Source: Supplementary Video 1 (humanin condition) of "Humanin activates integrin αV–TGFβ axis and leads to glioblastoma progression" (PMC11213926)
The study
The authors add humanin, a small peptide encoded in mitochondrial DNA, to patient-type human glioblastoma stem cells, which normally grow in suspension, and test how it affects their behaviour and signalling, including integrin and TGFβ signalling.

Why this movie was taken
It is one of a set of live recordings of X02 glioblastoma stem cells comparing scrambled humanin (control), humanin, and conditions with TGFβ, the integrin blocker GLPG0187 or anti-TGFβ antibody. This file is the 20 µM humanin condition. Cells were fixed to the dish with Cell-Tak adhesive the day before, then treated and recorded for 24 h on a Nanolive 3D Cell Explorer-fluo, a label-free microscope in which grey level generally follows refractive index. No dye or marker is mentioned. Single greyscale panel, no printed clock or scale bar. About 500 distinct images over 2,499 frames, so roughly 3 min apart if the file spans the full 24 h (inferred). The paper does not identify the small textured clumps between cells.

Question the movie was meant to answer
How do X02 cells move, and how far and how fast, during humanin treatment?

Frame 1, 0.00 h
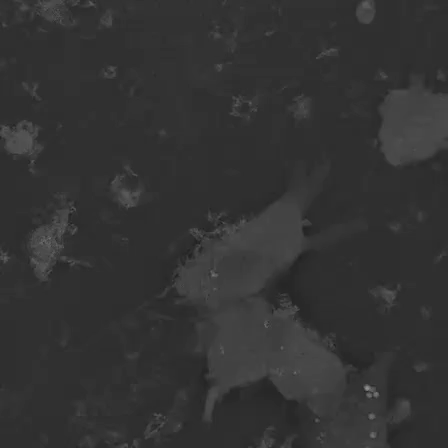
These are glioblastoma stem cells, tumour cells that normally grow floating in clusters and here sit on Cell-Tak, a glue that holds them without needing integrins. To travel, such a cell generally pushes out actin-driven protrusions, grips the surface or a neighbour through integrins, and pulls its body forward with actomyosin. In other systems, αv integrins also release TGFβ from its latent form, and TGFβ can in turn raise integrin and matrix production, so adhesion and signalling can feed each other. The experiment asks how cells move while exposed to humanin, which in other cells acts from outside through surface receptors.

At the start the cells are attached and already polarised rather than rounded. The central cell extends two broad processes from one end and fine, fibre-like extensions from the other, while its body abuts neighbours in a small chain, one of which has a short, blunt process. A more compact cell lies apart. The few highly refractile spheres in the lowest cell are probably lipid droplets. Textured clumps lie between cells and along their margins; they could be adhesive aggregates, debris or cell remnants. A single frame cannot show whether the processes are advancing, nor any effect of humanin.

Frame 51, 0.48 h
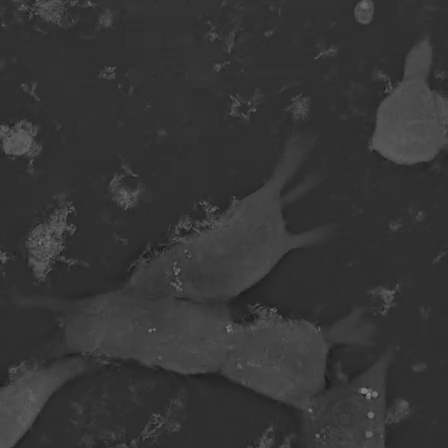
These cells are actively migrating: the middle cell of the chain repolarised within minutes. Its short, blunt process shrank away as a new one fanned out from the opposite flank, beside the central cell, and the body then flowed in behind it. Its front advanced much further than its boundary with the next cell, so it stretched and kept its contacts. Actin-driven protrusion followed by actomyosin pulling probably underlies this. The fine extensions I assigned to the central cell probably belonged at least partly to this neighbour.

The central cell slid the same way, keeping its processes at the other end, and the third cell put out a new process. Clumps on their margins travelled with them, so they stick to the cell surface, while free clumps stayed put.

The isolated cell extended a process, withdrew it and rounded up, then extended another: probing without much travel. The droplet-bearing cell barely moved, and another cell entered and reached the chain. Without the control, none of this can be credited to humanin.

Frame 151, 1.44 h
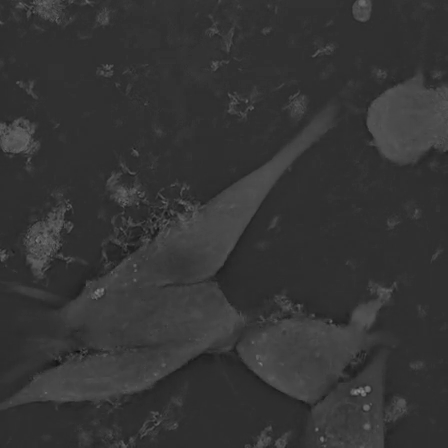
The central cell has committed to one direction. Within about 20 min it replaced three competing processes with a single long leading process, which then held its length. Its opposite end slid the other way along the middle cell, carrying its refractile granules, so it mostly stretched and its body gained little ground. Protrusive actin probably concentrated in one front as the others lost support, while the rear stayed gripped or was pulled by its neighbour. The clumps on its flank spread outward and toward the rear, so their attachment is looser than I suggested.

The newcomer crept along the middle cell's flank, its front reaching the far end of that cell by 1.44 h; a neighbour's surface probably gives it traction. Late in this interval the third cell rounded away from the chain, leaving a narrow contact, so these junctions can yield. Its opposite process reaches a free clump that barely moved.

The isolated cell repeatedly extended and withdrew its process without travelling, so protrusion alone is not moving it.

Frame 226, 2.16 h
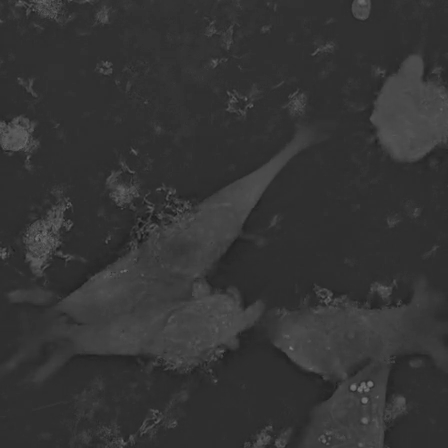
The newcomer completes a full step of migration, then stalls. Its long tail let go between 1.56 and 1.68 h, quickly shortening the rear as a process pushed out between the middle and third cells. Rear release probably freed the cell to advance through actomyosin contraction. The process was longest near 1.92 h, then drew back as the body became compact and lobed, apparently partly over the middle cell. Lost front adhesion with rising cortical tension could explain this; early mitotic rounding is possible but unproven.

The third cell dropped its clump-directed process, leaving the clump behind, and widened the opposing front beyond the droplet-bearing cell. Its body followed and its rear parted from the chain, so this is real translocation.

The central cell's leading process shortened after about 1.92 h, so the "commitment" I described was temporary. The isolated cell made blunt, short-lived protrusions, possibly pressure-driven blebs, with little net travel.

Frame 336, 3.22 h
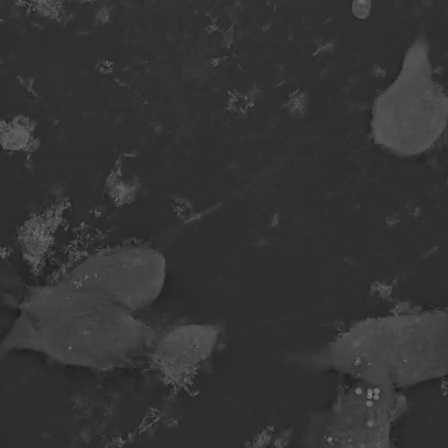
The chain rejoins under tension, then breaks, with cells recoiling apart. By 2.34 h the newcomer had reached the third cell and joined it by a narrow bridge, then elongated along it until 3.05 h. This respreading makes the early mitotic rounding I suggested unlikely.

Meanwhile the central cell reversed polarity. Its leading process had regained its length by 2.36 h; the body then retreated while the tip stayed near that place, so by 2.69 h the front had become a thin trailing tail. Adhesion probably outlasted protrusion there as actomyosin pulled the body back.

The break has an order. The bridge between newcomer and third cell had thinned by 3.08 h and its ends were frayed by 3.13 h, while the tail was still intact. By 3.17 h the newcomer had shortened sharply, the third cell had rounded away, and the central cell had pulled back from its tail. By 3.22 h only a faint strand with a clump beside it remained, probably a retraction fibre, and the third cell was already putting a faint new extension into the gap. Failure of this loaded contact could have unloaded the tail, though force is not measured. A general jolt is less likely, since most free clumps held position.

The isolated cell kept extending and withdrawing its process without much travel.

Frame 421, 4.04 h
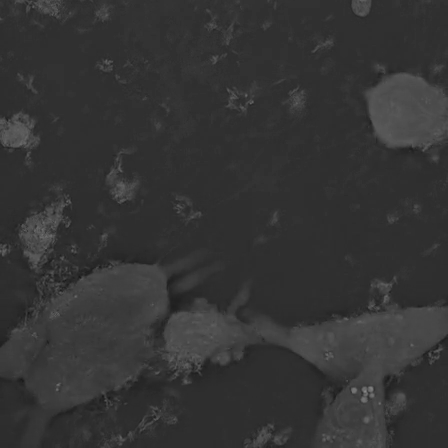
The broken chain reconnects: the newcomer and the third cell regrow protrusions into the gap and touch, or at least overlap, by 4.04 h. Both had begun by 3.27 h, within minutes of recoiling, so the earlier break did not fix a new direction. The third cell's broad process forked by about 3.5 h, shortened, then became a single long process by 3.91 h.

The newcomer's process came and went until its body broadened by 3.91 h. It then compacted and formed rounded bulges, probably pressure-driven blebs, as contact formed. Renewed contraction or load on the contact could explain this, though neither is measured.

The central and middle cells packed together until their boundary was hard to see. Close apposition or overlap is likelier than fusion, which is not shown. The middle cell kept a process at its far end, while the central cell's fine ones came and went.

The isolated cell completed two more extension–withdrawal cycles with little travel.

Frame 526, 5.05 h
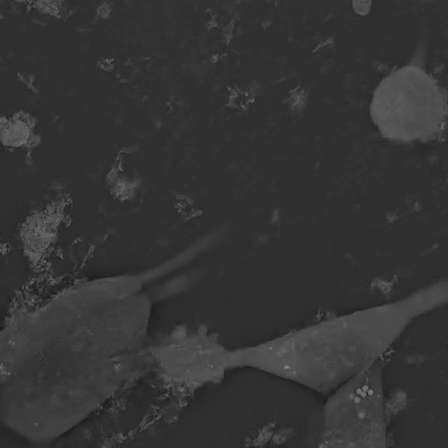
The reconnected chain is held by a contact that fails and re-forms. The newcomer and third cell had parted by 4.14 h, so the 4.04 h link was brief. They met again by 4.38 h; the bridge thinned and parted, or nearly so, between about 4.76 and 4.86 h, and was whole again by 4.91 h. The third cell meanwhile moved back toward the newcomer, carrying its granules with it, while its far end narrowed into a long process. Traction through the bridge could have pulled it, or it may have reversed polarity as the central cell did.

The newcomer hardly travelled. Just after the 4.14 h break its bulges had largely gone and it pushed a short pointed process into the gap; they returned around 4.38 h as contact re-formed and then differed from frame to frame. Repeated blebbing driven by cortical contraction fits this, and the smooth pause argues against simple early death, although stress is possible.

The central–middle pair shifted away from the newcomer but lengthened a process on the side it left, so protrusion and body movement were opposed. A boundary within the pair is visible again, arguing against fusion.

The isolated cell twice extended a process from the same side, elongating its body, then rounded up with only a faint process left and little net travel.

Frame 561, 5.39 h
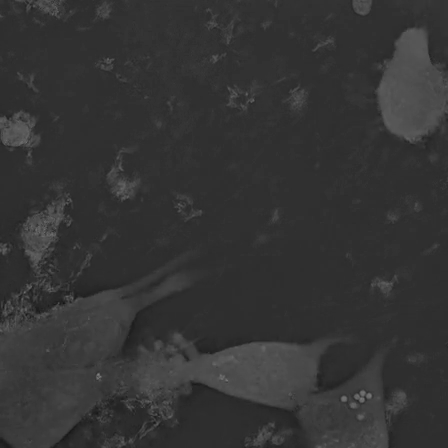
The third cell completes a step toward the newcomer by releasing its rear. Its long far-end process shortened between 5.11 and 5.27 h to a faint stub, and its body and granules then sat much closer to the newcomer, with a shorter bridge. That process was therefore acting as a trailing tail by now. Rear detachment plus actomyosin contraction is likely, though front traction and pulling by the newcomer remain inseparable. The droplet-bearing cell kept its contact and was drawn out toward the departing cell; its newly visible point may be protruding or merely uncovered.

The newcomer still blebs and is displaced toward the central–middle pair, which also kept retreating. One of the pair's processes drew back while the other's tip roughly held position, suggesting anchored tails rather than active fronts.

The isolated cell first bulged briefly, then between 5.21 and 5.27 h pushed a broad process along its faint old one, perhaps reusing a surviving attachment. Its opposite end stayed put, so it elongated rather than travelled.

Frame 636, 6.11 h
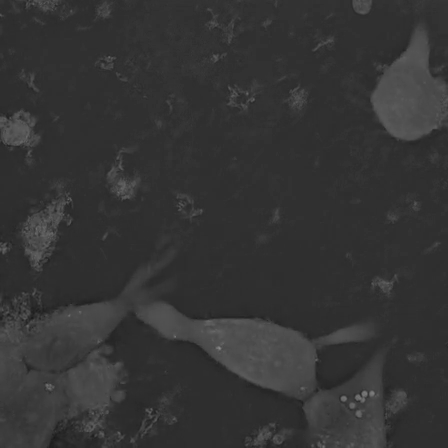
The third cell loses one partner and reaches for another. Its bridge to the newcomer fails between 5.50 and 5.63 h: the newcomer ends up against the central–middle pair, and the third cell compacts, as expected if a loaded contact gave way. The third cell had already begun a process beside that bridge. After the break this process broadens, sends out ragged, shifting points and advances until its now blunt tip meets or overlaps the central cell by 6.11 h. Actin-driven spreading probably powers this. The cell's granules move little and its rear still touches the droplet-bearing cell, so it mainly stretches. Its far-end stub also regrows into a process, so both ends protrude.

The newcomer still blebs after release, so tension through that bridge alone does not explain its blebbing.

The central cell extends a new, steeper branch from 5.75 h while an older process fades, so I was wrong to treat this end only as anchored tails. The isolated cell thins and regrows its process with little travel.

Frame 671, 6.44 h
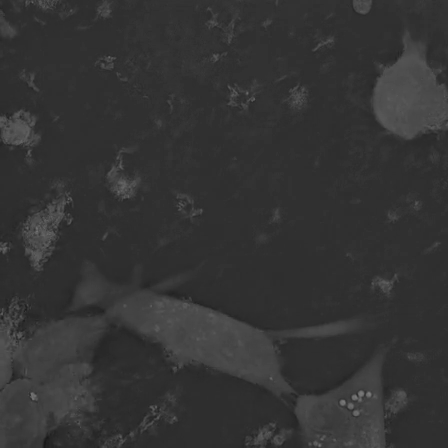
The third cell turns its stretch into real translocation. Its body flows steadily into the process it had extended: granules move forward and the narrow neck fills until the cell is a broad spindle. Actomyosin contraction behind a gripping front probably drives this. The front slides past or over the central cell's end instead of stopping there, so this contact did not halt it.

Behind it, the far-end process lengthens mainly because the body leaves while its tip stays nearly fixed; whatever made it regrow, it now acts as an anchored tail. The contact with the droplet-bearing cell is drawn into a taper with fine strands, suggesting adhesion under load.

Where the cells meet, the central cell's steep branch collapses by 6.22 h as a changing fan spreads out; overlap leaves the fan's owner uncertain. The central cell and newcomer keep retreating, and the newcomer's bulges become less distinct, either from weaker blebbing or from a shift in focus. The isolated cell's process shortens to a blunt stub, then puts out a thin tip without much travel.

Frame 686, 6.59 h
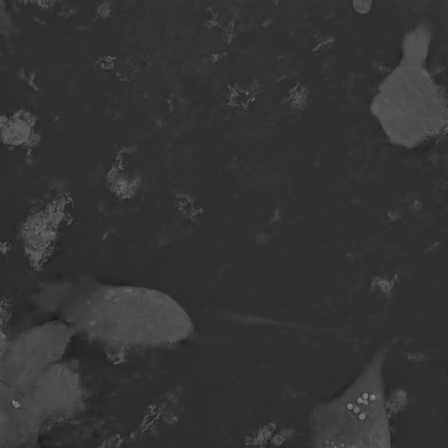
The third cell completes its step by letting go at the rear. Its tapered contact with the droplet-bearing cell thinned to fine strands by 6.52 h and had failed by 6.59 h, when the rear had become a smooth, rounded edge. The rear moved furthest, a surface clump midway less, and granules near the front least, so the cell shortened toward its front as well as travelling. Stored elastic tension and actomyosin contraction probably drove this. The droplet-bearing cell's edge rounded and its droplets shifted slightly the opposite way, supporting a loaded contact.

The far-end process is now a faint streak displaced toward the cell, so the anchor I described probably released; whether it remains connected is unclear.

The central cell's group also moved away, so the third cell may be partly towed. The remaining fine process where they overlap shrank away. The isolated cell regrew a broad process as its body became angular and shifted slightly away, again mostly elongating.

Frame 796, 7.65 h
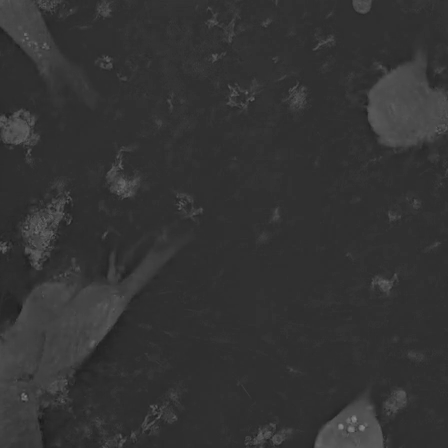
The third cell reverses polarity, but the new front fails. The end that had just let go forked by about 6.9 h, then consolidated into one process as the body compacted, so rear release fixed no lasting direction. Between 7.47 and 7.50 h that process collapsed and the body pulled back to a rounded stub at the leading neighbour's edge; by 7.55 h nothing of it showed beside the group. This fits recoil after loss of front grip, with the cell drawn under or behind its neighbours, rather than floating free.

The retreating group also turned back. One of its cells, probably the central cell or newcomer, spread against the third cell and raised several competing processes, which gave way to one long process and a short remnant as its body elongated. Protrusive actin probably became concentrated there.

The droplet-bearing cell had not moved at 7.50 h but had withdrawn by 7.55 h, its droplets moving with it. It followed the third cell's collapse, but no bridge joined them and free clumps held position, so a shared cause is unproven.

A new cell crawls in behind a frayed front, its granules following, so its body is travelling. The isolated cell bulges, then shortens its process and rounds up, with little travel.

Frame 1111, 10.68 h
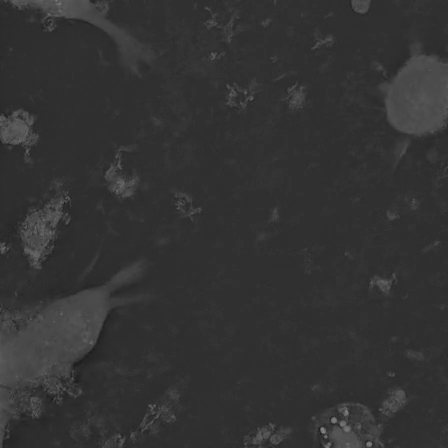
The group's consolidated front also proves temporary. Its long process shortened and had collapsed to ragged stubs by 8.66 h as one cell compacted into an oval against its neighbours. The group respread, and by 9.67 h an elongated body carried two new processes. One then thinned to a faint strand while the other shortened beside a thinner branch, so protrusion and anchorage still turn over faster than direction settles.

The incoming cell swept far in, then reversed. From 9.28 h its body pulled back out of view within about a quarter of an hour while its front's tip stayed nearly in place, so that process thinned into a long retraction fibre. A free clump in its path is gone, probably carried away on its surface. A cell, possibly the same one, then re-entered behind a forked front.

The droplet-bearing cell probably dies. It had rounded into a dense dome by 7.9 h; a smooth pale blister then swelled from it at 9.1–9.6 h and was gone by 9.9 h, leaving a pale, grainy remnant with a denser core and scattered droplets. Swelling and rupture with loss of cytoplasm fits this sequence better than thin spreading, although no death marker is present.

The isolated cell shifted away and rounded up, leaving fine strands; contraction or mitotic rounding could do this.

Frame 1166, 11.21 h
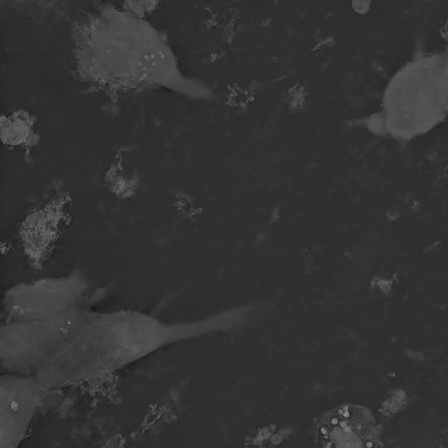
The group's leading cell repeats its cycle of competing fronts, but this time the body follows. Its upper process widens, collapses to a stub by 10.82 h and regrows by 10.87 h, while its lower side splits into two, making three by 10.95 h. The upper one then collapses again to a point with fine strands, and by 11.21 h one lower process dominates. The body and granules advance toward it, carrying the flank clump along, so this is translocation, probably actomyosin flow behind a gripping front. Its neighbours come further into view, so the group shifts too, whether towed or self-propelled.

The re-entering cell also travels: its granules move steadily inward and clumps ride on its rear. Its fork narrows, shrinks to a thread by 11.12 h, then regrows along a similar heading, so polarity outlasted loss of the protrusion.

The isolated cell produces changing bulges and points, making the mitotic rounding I suggested unlikely. The droplet-bearing cell hardly changes, as expected of a dead remnant.

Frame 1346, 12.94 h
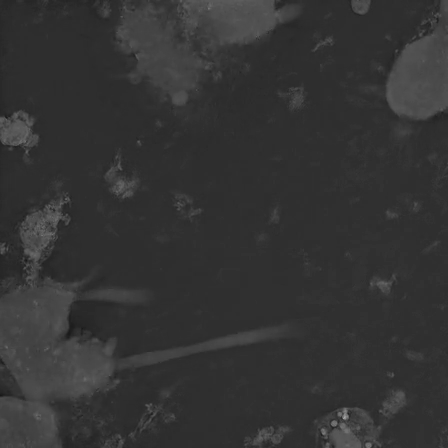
The group's leading cell keeps its front for about an hour and a half, then loses its gain. Through 12.65 h one process holds the same heading, its tip fanning repeatedly, but the body gains little: it edges forward until about 11.8 h, slips back, then recovers. By 12.94 h the body has pulled back to a ragged edge, leaving a long, straight process whose tip has barely moved. That process is probably now an anchored tail under actomyosin tension, so the translocation I described was temporary. The neighbour above rounds, respreads and pulls a strand of clump material against itself while lengthening its own process.

The re-entering cell reaches a free clump by 11.49 h; the clump is gone by 11.78 h, probably carried off on its surface, as the cell rounds up. It then turns away, crossing toward the field edge behind a new blunt process. A bulging, indistinct second cell follows it in. Material on its lower margin reaches another free clump at about 12.1–12.3 h and draws away without removing it, and by 12.94 h the second cell lies against the first.

The isolated cell still forms short bulges until about 12.8 h, is smoother by 12.94 h and shifts slightly; the droplet-bearing cell stays inert.

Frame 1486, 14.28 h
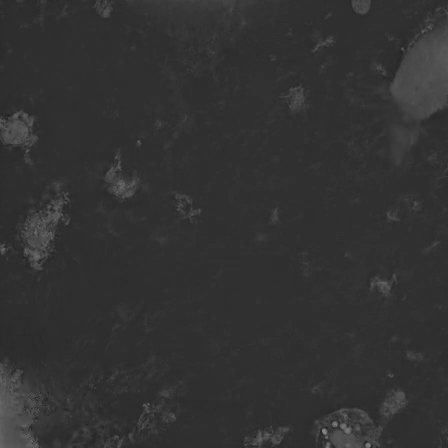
The group's leading cell releases its anchored tail, tries a new direction, then leaves with its neighbours. At 13.03 h the base of the long process had faded while its tip still held; from 13.08 h the tip let go and the piece shortened toward the cell, leaving only a faint strand by 13.18 h. The body blunted meanwhile, which supports adhesion failure under actomyosin tension. Probably the same cell, though overlap makes this uncertain, then repolarised roughly sideways: a new process grew by 13.47 h, thinned to strands at 13.75 h and broadened again by 13.85 h. By 14.06 h it had frayed into fine points, and by 14.28 h the group had almost left view. Its neighbours may have towed it, or their contraction may have overcome its weak front grip.

The strand joining the neighbour to the free clump snapped by 13.16 h. Clump material stayed on the departing cells while the main clump held position, so its grip on the dish outlasted its internal cohesion.

The bulging cell briefly put out a process on the side away from its companion, lost it, and both then withdrew from view. The isolated cell formed short-lived processes, then a faint fan, with little travel. The droplet-bearing cell kept its outline although droplets shifted inside.

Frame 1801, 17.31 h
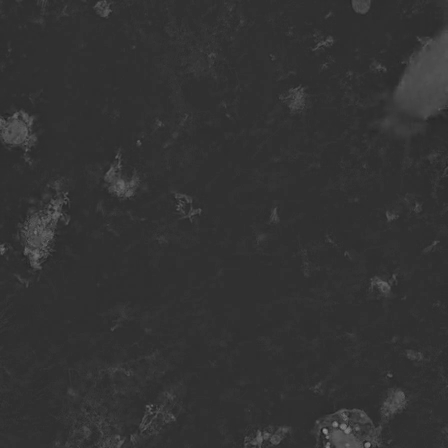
The mobile cells have now emptied the field, leaving two that stay put for different reasons. The last cell at the lower margin, still coated with clump material and probably part of the departing group, slips out between 14.28 and about 15.8 h, and none returns by 17.31 h. The large free clumps held position, so this was cell migration rather than a shift of the dish. A fine textured patch remains near its path; it could be retraction fibres, matrix or adhesive.

The isolated cell is still active. Its faint process keeps changing shape and direction: a fan at 15.29 h, blunt at 15.79 h, pointed sideways at 16.30 h, nearly gone at 16.81 h, then broad again. Its body recedes by 15.79 h and later returns, so protrusions probably form without lasting grip or coordinated traction. The droplet-bearing cell hardly changes, still favouring death.

Counting only cells in view would now underestimate motility, because the travellers have left.

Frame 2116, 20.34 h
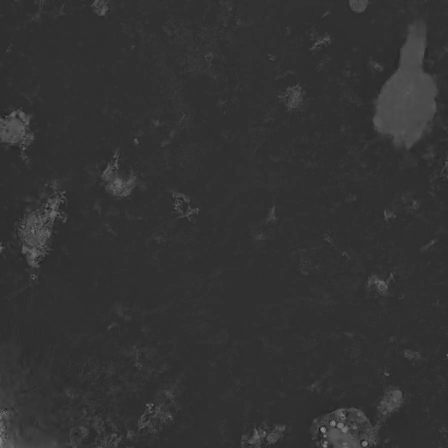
The isolated cell releases its hidden rear and recoils, then turns its protrusion the other way. Its frayed process keeps changing from 17.81 h, and by 18.61 h it is still only a pale fringe. Then, within about three to six minutes, the part of the cell that had lain beyond the field edge pulls in, and by 18.66–18.71 h nearly the whole cell is visible and ringed by fine strands. A dark spot inside it moves by less than a quarter of the cell's diameter, so most of this is shortening after rear release, probably driven by actomyosin, with a modest step toward the old process. That process may have given some grip, so I was too quick to say its protrusions form without lasting hold.

A process appears at the opposite end by about 18.75 h, is gone at 19.33 h as the cell rounds up and bulges, then regrows into a thick extension by 20.34 h. The changing bulges, including a small sphere at the other end at 19.83 h, are probably pressure-driven blebs. They subside as the process lengthens, which fits a live cell shifting from cortical contraction to polarised protrusion rather than dying. The body barely follows the new process, so it is mainly elongating.

A hazy edge enters the lower corner from 18.83 h, with clump material there by 20.34 h; a departed cell may be returning. The droplet-bearing cell stays inert.

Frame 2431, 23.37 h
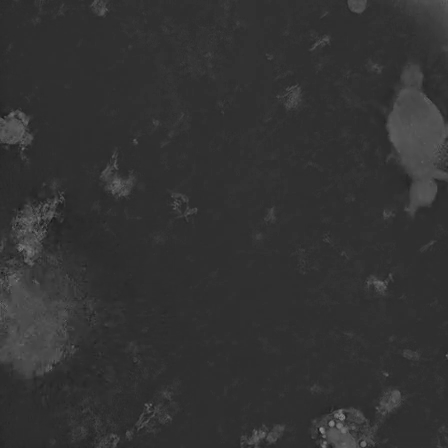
A travelling cell returns, so the emptying of the field was temporary. The hazy edge seen at 20.34 h had withdrawn by 21.35 h; from about 22.0 h a cell enters from the same corner behind a coat of clump material and meets the large free clump by 22.6 h, then turns toward the field edge by 23.37 h. The clump's loose lower strand is gone and its near end is slightly displaced, so the cell probably tugs on it. The cell's blurred outline could mean it rides above the focal plane, with little grip on the dish.

The isolated cell hesitates between two ends. Its thick extension thins, broadens, shrinks to a stub at 22.32 h and regrows by 22.6 h, while the opposite end starts to protrude; the body then shifts that way, so this is modest translocation. By 23.37 h that end carries a rounded lobe on a narrow neck, plus a thin side process, probably squeezed out by cortical contraction, and a short process persists at the first end. The lobe is too small to suggest ordinary division.

A haze near this cell may be another arrival. The droplet-bearing cell remains inert.

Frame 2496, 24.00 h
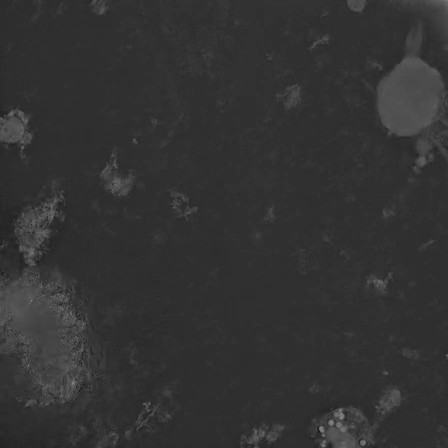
The isolated cell ends the recording by losing one of two opposed processes and moving toward the other. The lobe I attributed to cortical squeezing had become a pointed process by 23.48 h, so it was at least partly a real extension. The body edged away while this process lengthened, then moved faster between 23.89 and 24.00 h as the process collapsed to small beads beside fine strands. Adhesion failure followed by actomyosin recoil probably explains this. The cell is now round with one frayed process; mitotic rounding is possible, but it has rounded and respread before.

The returning cell pulled back and formed rounded bulges by 23.59 h. A broad body then spread along the field edge from 23.68 h, reaching back to the large clump; this is the same cell respreading or a second one overlapping it. Clump material coats its advancing margin.

The droplet-bearing cell stays inert. Over 24 h, then, these cells protrude and repolarise repeatedly under humanin, but this movie alone cannot show whether humanin changed their motility.

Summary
These glioblastoma stem cells crawl by repeated cycles of protrusion, body advance and rear release, but rarely hold one polarity. Actin-driven protrusion, adhesion and actomyosin contraction probably power the cycle, though none is labelled.

Early on, a chain of cells repolarises within minutes. Its bridge frays by 3.13 h, just before the cells recoil, and reconnects by 4.04 h. The third cell then makes the clearest step: it loses the newcomer by 5.58 h, extends a front, flows into it, and lets go of the droplet-bearing cell by 6.59 h. By 6.9 h its former rear is a forked front, which collapses at 7.50 h as the cell pulls back behind its neighbours. At 12.94 h the group's leading cell has pulled back from a long process whose tip barely moves, so a front probably became an anchored tail. The travellers leave at about 14–16 h, and at least one cell enters from about 22 h.

The isolated cell protrudes throughout with little net travel. The droplet-bearing cell rounds, swells a pale blister at 9.1–9.6 h that is gone by 9.9 h, and is then inert, so it has probably died.

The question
Partly answered. How they move is fairly clear: the frames from 4.04 to 6.59 h show a whole step, and 12.94 h shows a process outlasting its body's advance. How far varies. The third cell travels a little under half the field width in about 2.5 h, while the isolated cell ends less than one diameter from its start (0.00 and 24.00 h). If the movie shows the instrument's full 90 µm field (PMC6922317), the third cell averaged roughly 15–20 µm/h, unevenly: its body jumped about 14 µm between 6.44 and 6.59 h as its rear let go. Without a scale bar or clock these values are provisional. Cells leave view and identities are lost, so population speed cannot be measured.

In the scrambled-humanin movie the cells also extend processes, leave retraction strands, bulge and carry clump material. The share of cell outline changing between images was similar (about 9–16% with humanin, 10–14% with the control), although a clustered group stayed in view there. With one field each, this shows that the behaviours are not unique to humanin, but cannot show whether humanin changes them.

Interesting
1. Processes change role from front to tail, so adhesion at the tip may outlast protrusion. It happens in at least three cells (2.36–2.69, 9.28–9.5 and 12.7–12.94 h). I am fairly sure of the behaviour but not of its cause. Imaging labelled actin and paxillin would test it, with GLPG0187 showing whether αv integrins hold the tip.

2. Contacts between cells seem to carry load. When the third cell let go at 6.54–6.59 h, the droplet-bearing cell's edge and droplets shifted the opposite way, and at 3.13–3.17 h a bridge frayed just before the cells on both sides recoiled. Neighbours could therefore tow one another and alter single-cell tracks. I am moderately sure. Laser-cutting a contact and measuring recoil, with and without a myosin inhibitor, would test it, as would tracking sparsely plated cells.

3. Cells carry clump material and probably remove free clumps, while a large clump stays on the dish as its strand snaps (12.94–13.16 h). Cells may be remodelling their substrate or gripping the adhesive itself. Clump-coated cells also appear in the control, so this does not need humanin. The association is clear, but the material is unknown. Fluorescent Cell-Tak, matrix staining and cell-free dishes would identify it.

